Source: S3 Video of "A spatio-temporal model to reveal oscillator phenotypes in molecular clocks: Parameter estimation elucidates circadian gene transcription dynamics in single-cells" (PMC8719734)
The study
The authors build a statistical model of a gene's feedback loop in single cells and fit it to light recordings from living slices of mouse suprachiasmatic nucleus (SCN), the brain's circadian master clock, to compare the clock's behaviour from place to place.

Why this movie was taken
It is replicate 3 of three recordings used as input data. Organotypic bilateral SCN slices carry a luciferase reporter for the core clock gene Cry1; more light means more reporter. No treatment is described. An EM-CCD camera recorded for 5 to 6 days with 0.5 h exposures. The file has 288 frames of 239 by 390 pixels, with no printed clock or scale bar; a neuron covers about 8 by 8 pixels. The frames appear green and magenta, but the paper does not say what the colours mean; it describes one reporter only. Slice orientation, and whether one or both SCN sides are in view, are not stated.

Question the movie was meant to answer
How does the Cry1 reporter signal change over several days, and does its behaviour differ between parts of the tissue?

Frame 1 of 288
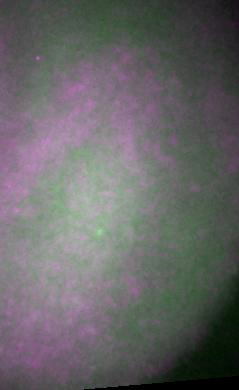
The tissue is a living SCN slice, whose neurons each run a delayed negative feedback loop. From other work, CLOCK and BMAL1 drive *Per* and *Cry* genes through E-boxes, and PER and CRY proteins accumulate hours later, enter the nucleus and shut that drive off until they are degraded, giving a cycle of about 24 h. *Cry1* also carries ROR/REV-ERB elements that help delay its peak. Neuropeptides such as VIP, along with other signals, keep the cells synchronised, yet SCN regions often peak at slightly different times. Luciferase here follows *Cry1* transcription with a lag, and the slice structure preserves coupling, so the recording can ask whether rhythm timing and strength vary with place.

At the start, *Cry1* reporter activity is already widespread: a diffuse glow fills much of the tissue and fades toward the slice margin. Few cells stand out, probably because light from overlapping neurons scatters through the thick slice. One compact bright spot in the central tissue may be a strongly expressing neuron. The two display components differ in balance between patches, but with one reporter described and their meaning unstated, I would not read them as cell types. A single frame cannot tell whether transcription is rising or falling.

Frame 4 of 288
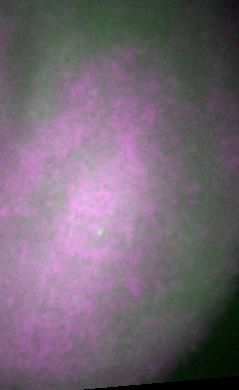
Neurons in the central tissue are probably entering the rising phase of their *Cry1* cycle. Over about 1.5 h the glow there strengthens in each successive frame, too steadily for flicker, while tissue toward the slice margin changes much less. Underneath, *Cry1* transcription has probably been released from repression, and newly made luciferase is accumulating faster than it is lost, so the start of transcription would precede this light. Many neighbouring cells brighten together without any visible spread from one source, as expected of a coupled population at similar phase.

The weaker response near the margin could mean a different phase, lower amplitude or fewer reporter neurons. Luciferin supply or slice settling could also raise light early on, though a supply effect should be more uniform. The rise is mainly in one display component, whose meaning is unstated, so the change in brightness is only provisionally a reporter change. The compact spot stays put and brightens little compared with its surroundings, so the idea that it is a strongly expressing clock neuron remains unproven.

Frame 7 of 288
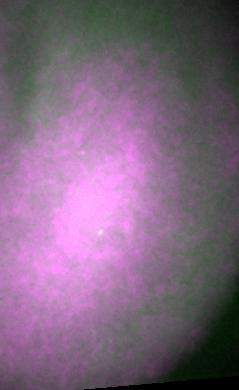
The central neurons are still climbing their *Cry1* cycle, and the difference between them and the outlying tissue is widening. Over another 1.5 h the core brightens in every frame until it merges into one continuous patch, and a weaker rise extends through the tissue beside it, while the margin stays almost unchanged. Luciferase synthesis in the core therefore probably still exceeds its loss. The gains are shrinking, though, and tissue at the ends of the core has almost levelled off, so repression may already be catching up there first.

This regional pattern weakens uniform luciferin supply as the cause, although slice settling remains possible. The patch's apparent growth need not be a travelling wave: neighbouring cells rising together at lower amplitude, or slightly later, would look the same, and scattered light would broaden it. The core is nearing display saturation, which exaggerates its slowing and hides differences between cells.

The compact spot again barely changes as its surroundings brighten, making a rhythmic neuron in phase with them less likely; a steady emitter or artefact fits better.

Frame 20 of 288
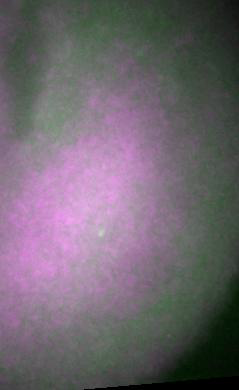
The central neurons have passed the crest of their *Cry1* cycle and are now declining. Their glow strengthens until about 1.5 h after the last note, then weakens steadily over the next 5 h. Luciferase loss now exceeds synthesis, probably because PER/CRY repression has cut transcription, with REV-ERB contributing if the reporter carries *Cry1*'s intronic element. Since existing mRNA and enzyme outlast that cut, transcription probably peaked before the light did. Display saturation hides the exact crest.

The decline is not even. One end of the core, and a strip beside the dark gap at the tissue edge (perhaps the third ventricle), crest about 1 h before the core. One flank crests last, roughly 0.5 to 1 h after the core, so the brightest point moves toward that side. Later-phased flank neurons would explain this, as would slower reporter loss; one cycle cannot show a repeating phase wave. In other SCN slices, the daily wave begins dorsomedially and passes through the core before the shell [PMC7341843], which the early strip would fit. The rise and fall weakens slice settling as the explanation, although a transient after setup remains possible.

The compact spot persists as its surroundings dim, further supporting a steady emitter or artefact.

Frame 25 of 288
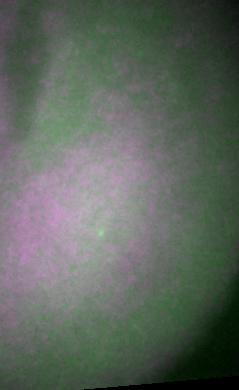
The central neurons are still in the falling phase of their *Cry1* cycle. Their glow fades smoothly through these 2.5 h without a rebound, so luciferase loss continues to outpace synthesis and *Cry1* transcription is probably still repressed. In other cells, luciferase activity has a half-life of about 2 h at high luciferin but far longer at low luciferin [PMC5117186], so part of this slope may be enzyme and mRNA turnover rather than ongoing change at the promoter.

The flank neurons are dimming too, but slightly more slowly, so that they now match the core instead of trailing it. The end of the core and the strip beside the dark gap have lost the most. This strengthens the regional difference, but a later phase or slower reporter loss would both leave the flank glowing longer.

The fall is almost entirely in the display component that rose earlier, while the other holds nearly steady across tissue and in the compact spot. The two components therefore do not report the same thing at the same moment. The steady one could be a reference, or a second signal at a quiet phase of its own cycle.

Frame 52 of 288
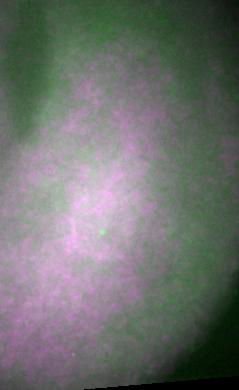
The neurons have gone through their trough and begun a second cycle. The component followed so far as *Cry1* continues to fade for about 7 h, reaches its lowest near 19 h, then climbs for some 6 h, steeply over the last 3 h. Its return about 24 h after the first rise argues strongly for a circadian rhythm rather than a setup transient; underneath, falling PER/CRY and REV-ERB repression has probably let transcription restart. Neurons at one end and in the strip beside the dark gap recover 1 to 1.5 h before the core, and the flank that dimmed last follows about 0.5 h behind it. The same order in fall and rise supports true phase differences.

The other component is rhythmic too. It starts rising in the core as the first nears its trough, crests at about 23 h while the first is only part-way up, and is falling by the end. The same tissue thus yields two signals at different phases. A brief pulse from a long flat floor suggests a second readout such as calcium, which has this waveform in other SCN slices [PMC3666084], though nothing here identifies it.

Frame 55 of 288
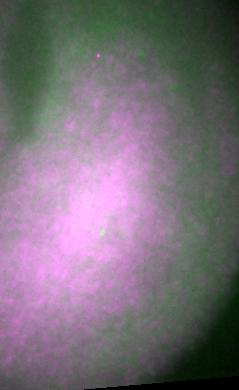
The core neurons are climbing steeply through their second *Cry1* cycle, if the component followed first is the reporter. Over 1.5 h that component strengthens in every frame: separate patches along one side and one end of the core brighten first, then fill in to form one continuous patch. Small groups of neurons may lead their neighbours slightly, although uneven amplitude would look similar and display saturation now hides the core's detail. Luciferase synthesis probably far exceeds loss, with PER/CRY repression still weak.

The first cycle formed a similar merged patch almost exactly 24 h earlier. The same cells thus return to a similar state on schedule, which suggests a stable regional pattern. The margin is again much weaker, but it passed the middle of its rise no later than the core, so fewer reporter neurons or scattered light explain its dimness better than a delay.

The other component eases in the core and around it while the first rises, so the two signals are out of phase. The compact spot again does not join the surge.

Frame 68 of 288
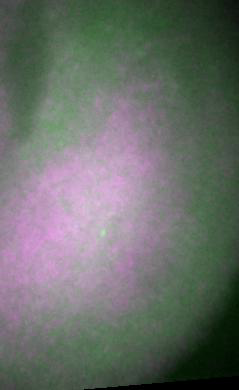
The core neurons have crested in their second cycle and entered the falling phase. The component followed as *Cry1* strengthens for another 1 to 2 h, then fades steadily over the remaining 5 h, so luciferase loss again outpaces synthesis, probably because PER/CRY and REV-ERB repression has returned. This crest comes about 24 h after the first, although display saturation blurs its exact timing.

The decline repeats the first cycle's regional order. Tissue at the end that rose first dims first, and the strip beside the dark gap is also early. The core follows and is still the brightest tissue, while one flank loses proportionally less and nearly catches up with it. A region that both rises and fades early fits an earlier phase better than slower reporter loss elsewhere. Such a recurring sequence suggests that coupling holds these regions at stable phase offsets, though amplitude differences may contribute.

The other component has settled back to a flat floor, having crested about 5.4 h before the first. In other SCN slices, neuronal calcium peaks 5.5 h before *Cry1*-luc and shows the same brief peak and long trough [PMC3666084]. The first component is therefore probably *Cry1*-luciferase and the second a calcium indicator, although this recording names no such label.

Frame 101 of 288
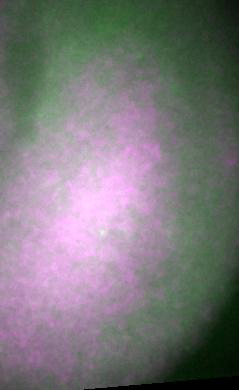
The core neurons have passed through a second trough and are climbing into a third *Cry1* cycle, if the component followed first is the reporter. It fades for about 9 h to its lowest near 43 h, stays low for 2 to 3 h, then climbs for 6 h or so. One end and the strip beside the dark gap lead by 1 to 2 h, the core then surges over the last 3 h, and the flank lags again. This comes about 23.5 h after the previous rise, without obvious damping. Underneath, PER/CRY and REV-ERB repression has probably built up and lifted again, while coupling preserves regional phase order.

The other component starts rising in the core near the first's trough, crests at about 46.5 h while the first is part-way up, and falls during the surge, so its lead recurs. The same relation between calcium and *Cry1*-luc is known from other SCN slices [PMC3666084], making calcium likely but not proven here. Brief single-frame specks in the first component, typical of long low-light exposures, also favour it as luciferase.

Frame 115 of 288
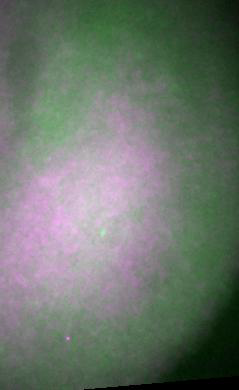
The core neurons have crested in their third *Cry1* cycle and are falling again, if the component followed first is the reporter. It strengthens for another 1 to 2.5 h, then fades over the remaining 4 to 5 h. This crest again comes about 24 h after the last, so PER/CRY and REV-ERB repression has probably returned on schedule, with luciferase loss now exceeding synthesis.

The two ends of the core dim early. The late flank is still brightening as the core reaches its crest, and it holds its signal while the centre fades. A delayed rise as well as a delayed fall favours a true phase lag in flank neurons over slower reporter loss alone, and coupling probably maintains it.

The centre's mixed appearance partly reflects persistence of the other component, which may exaggerate the contrast with the flank. The compact spot keeps that component while the first fades around it, arguing further against a strong *Cry1* neuron.

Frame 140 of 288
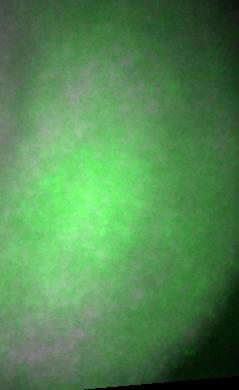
The neurons have passed through a third trough and are well into leaving it, if the component followed first reports *Cry1*. It fades for about 9 h, lingering slightly on the late flank, and is lowest near 66 h in the core. One end and the strip beside the dark gap turn upward about 2 h earlier and are clearly recovering by the end; the core is rising too, from well behind. PER/CRY and REV-ERB repression has probably eased, letting *Cry1* transcription restart before enough luciferase accumulates to dominate. The same regions dimmed early in earlier cycles, so early return as well as early loss supports a true phase lead there. The other component's strength masks much of the core's recovery.

That other component begins its climb before the first's trough and crests across the core as the recording reaches this point, some 3 to 4 h after the first began to recover. Its pulse thus recurs for a third cycle, as a calcium rhythm would. The compact spot loses contrast as the core approaches the display's ceiling, so its apparent fading says little about the cell.

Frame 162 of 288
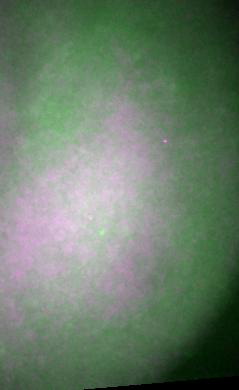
The core neurons complete the rise and crest of a fourth *Cry1* cycle and are well into its fall, if the component followed first is the reporter. It climbs steeply for about 5 to 6 h, crests near 75 h, then drops clearly over the next 5 h. This crest falls about 23 h after the last, so PER/CRY and REV-ERB repression has probably lifted and returned on schedule. Damping is not apparent, even in tissue too dim to saturate.

Regional order also recurs: one end and the strip beside the dark gap start first, the core overtakes them, the ends dim early, and one flank runs slightly behind the core. Tissue on the core's opposite side looks late too, but it falls in step with the core. The second component is weaker there, which leaves its remaining *Cry1* signal more conspicuous.

The other component crests at the start and is falling while the first rises, giving a lead of about 5.5 h. The compact spot stays fixed and gains little of the first component, unlike a *Cry1*-rhythmic neuron.

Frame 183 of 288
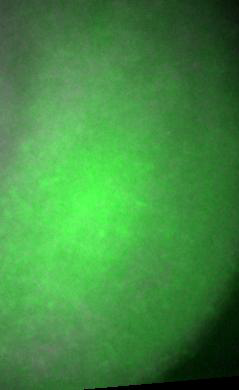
The neurons move from the falling phase through a fourth trough, if the component followed first reports *Cry1*. It fades in the core for about 9 h to its lowest near 90 h, disappearing 1 to 2 h earlier at one end and in the strip beside the dark gap, and lasting slightly longer on the late flank. PER/CRY and REV-ERB repression has probably kept *Cry1* transcription low while remaining luciferase was lost. By the end, faint patches show that neurons at the early end and strip are already escaping repression; they turned upward near 88 h, about 24 h after the similar early return in the last cycle. The end that dims first is again among the first to recover, supporting its phase lead, while the core has barely left its minimum.

The other component changes little in the core for about 5 h, then climbs smoothly for the remaining 5 h, strongest in the core and extending toward the flank. Its rise beginning just before the trough now recurs for a fourth cycle, so the offset between the two signals is stable. A calcium rhythm remains the likeliest reading but is unproven here.

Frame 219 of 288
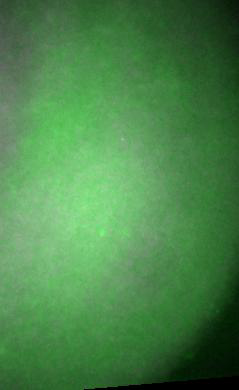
The neurons run through most of a fifth *Cry1* cycle, from first escape to late decline, if the component followed first is the reporter. It strengthens at the early end within about 2 h, spreads through the core by 4 to 6 h and is strongest near 8 h, then fades over the next 10 h, with about a quarter of the core's swing still to lose. This crest comes 23 to 24 h after the last with little damping, so PER/CRY and REV-ERB repression has probably lifted and returned on time in the coupled network.

One end and the strip beside the dark gap dim while the core is still bright. Tissue on both sides of the core trails it, but only by about 0.5 h or less. The stronger second component in the core makes that lateral delay look larger than it is, and slower reporter loss could contribute.

The other component peaks within the first 2 to 3 h, about 5.5 h ahead, falls as the first crests and then stays flat. The compact spot stands out again once the core drops from the display's ceiling.

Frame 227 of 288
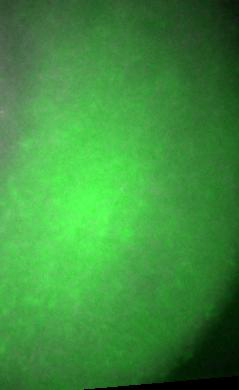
The neurons settle into their fifth trough, if the component followed first reports *Cry1*. Its remaining pale contribution in the core and lateral tissue thins through these 4 h and is slight by the end, so residual luciferase is probably being lost while PER/CRY and REV-ERB repression keeps new transcription low. At the early end and in the strip beside the dark gap, the loss has already stopped and a very faint return has begun, which keeps their lead of about 2 h over the core.

The other component climbs in the same cells, modestly at first and then faster over the last 2 h, most strongly in the core and more weakly in the tissue around it. This is its fifth such rise, so coupling appears to hold the offset between the signals for days. Calcium still fits but remains unproven.

The compact spot loses contrast in the brightening core, where the display is close to its ceiling. A fainter neighbouring spot brightens with the core and could be a rhythmic neuron.

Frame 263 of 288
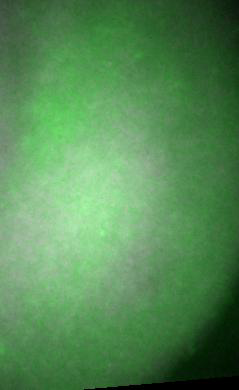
The neurons run through most of a sixth *Cry1* cycle, from trough to late decline, if the component followed first is the reporter. It returns at the early end and in the strip beside the dark gap within about 3 h, fills the core by 6 h, is strongest near 9 to 10 h and then fades over the next 8 h. The crest comes about 24 h after the last, so PER/CRY and REV-ERB repression has probably lifted and returned on schedule. The swing is now about a tenth smaller than in the last cycle, including in tissue too dim to saturate. Mild luciferin loss, weaker *Cry1* drive or some loss of synchrony could each cause this.

The early end and strip again fade first, and the flank trails the core by about 0.5 h. The other component peaks near 4 h, 5 to 6 h ahead of the first, has fallen by the crest and stays flat to the end. Where *Cry1* has already faded beside the core, this steady signal is simply unmasked.

The compact spot again emerges as the second component drops from the display's ceiling.

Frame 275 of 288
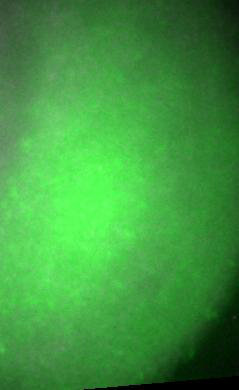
The neurons settle into their sixth *Cry1* trough, if the component followed first is the reporter. Its remaining signal in the core and lateral tissue thins through these 6 h and is slight by the end, lingering mainly along one lateral edge. PER/CRY and REV-ERB repression has probably kept *Cry1* transcription low while leftover luciferase and mRNA were lost. The early end stops fading about 2 h before the core and has begun a faint return, so its lead persists.

The other component changes little in the core for about 2 to 3 h, then climbs quickly until the core merges into one near-saturated patch. The surge comes about 24 h after the previous one, so the coupled network still holds period and offset on day six. Calcium remains compatible but unproven.

The compact spot disappears where the core nears the display's ceiling, so its loss there has no clear biological meaning. Several cell-sized spots beside the core and near the margin sharpen as the tissue brightens, and may be individual rhythmic neurons.

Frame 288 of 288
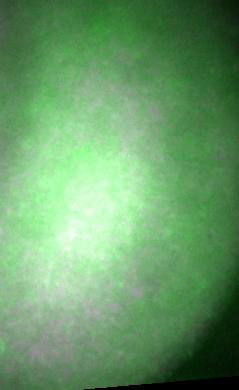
The neurons escape their sixth trough and are climbing steeply into a seventh *Cry1* cycle when the recording ends, if the component followed first is the reporter. It returns within 1 to 2 h at the end that led before, appears in the core after about 3 to 4 h, and strengthens fastest over the last 2 h while one lateral zone lags. PER/CRY and REV-ERB repression has probably lifted again, allowing luciferase synthesis to outpace loss. The crest is not recorded.

The other component stays near saturation in the core for the first few hours and weakens at the leading end as *Cry1* rises there, so its lead persists. Calcium fits but is unproven; new single-frame specks in the first component again favour it as luciferase.

Over six days, the return at roughly 24 h intervals and the recurring regional order suggest that coupling holds neurons at stable phase offsets. Saturation and overlapping signals leave regional amplitudes uncertain.

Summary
Each SCN neuron runs a delayed feedback loop. In other work, CLOCK/BMAL1 drive *Per* and *Cry*, PER/CRY later repress that drive, REV-ERB helps time *Cry1*, and neuropeptides such as VIP synchronise the cells. If the component followed first is *Cry1*-luciferase, which is likely, the population crests near 5, 29, 52, 75, 99 and 123 h, a period of about 23.6 h. It is climbing a seventh time when recording ends at 143.5 h. Each rise probably reflects release from repression, followed by luciferase synthesis exceeding loss; each fall reflects returning repression and enzyme and mRNA turnover. One end of the tissue and a strip beside the dark gap (perhaps the third ventricle) rise and fade 1 to 2 h before the core, and one flank trails it by about 0.5 h. A second component starts a brief pulse near each *Cry1* trough and peaks about 5.5 h ahead of the *Cry1* crest. The recurring order over six days suggests that coupling preserves synchrony and regional offsets, although coupling itself was not tested.

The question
The movie answers largely. The probable *Cry1* signal cycles about once a day: it is rising at frame 1, declining at 25, 115 and 219, near trough at 227 and 275, and climbing at 288. The swing is steady for four cycles, slightly smaller in the fifth and about a tenth smaller again in the sixth. Behaviour also differs by place. Maps of timing from the first and second halves of the recording agree closely, and early regions are early in both rise and fall, so slower reporter loss elsewhere cannot be the whole explanation. The early strip fits the dorsomedial start of the daily wave known from other slices [PMC7341843], if the gap is the ventricle. Lateral delays look larger than they are, because the second component is strongest in the core. Core amplitude remains uncertain because of saturation and scatter. Single-cell behaviour is not resolved, and component identities and slice orientation are unstated.

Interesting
1. The same tissue carries a second daily signal that leads by about 5.5 h (near saturation at 279). The other two replicates show the same pair. In other SCN slices neuronal calcium leads *Cry1*-luc by 5.5 h, with a brief peak and a long trough [PMC3666084], so a calcium indicator is likely. A simple time-shifted copy of one reporter would not give the different waveform. The raw channels and viral vector would settle it; VIP-receptor or calcium-channel block would then test what drives the lead.

2. The balance shifts toward that second component over days, mainly because it grows: its floor rises by about 40% throughout the tissue. At matched phase, the *Cry1* signal at frame 25 and at about frame 213, four cycles later, is nearly equal. Growing indicator expression would explain this, but display scaling is possible, since the faint light outside the tissue grows in proportion. Raw intensities would test it, and luciferin replenishment would test the late *Cry1* decline.

3. The compact spot persists in place and belongs almost entirely to the second component, without following its neighbours' *Cry1* cycle. It could be a heavily labelled or dying cell, or an autofluorescent artefact; I am fairly confident that it is not a strongly *Cry1*-rhythmic neuron. It vanishes late only where the core nears the display's ceiling. Its raw trace, followed by staining for neuronal, glial and cell-death markers, would help.

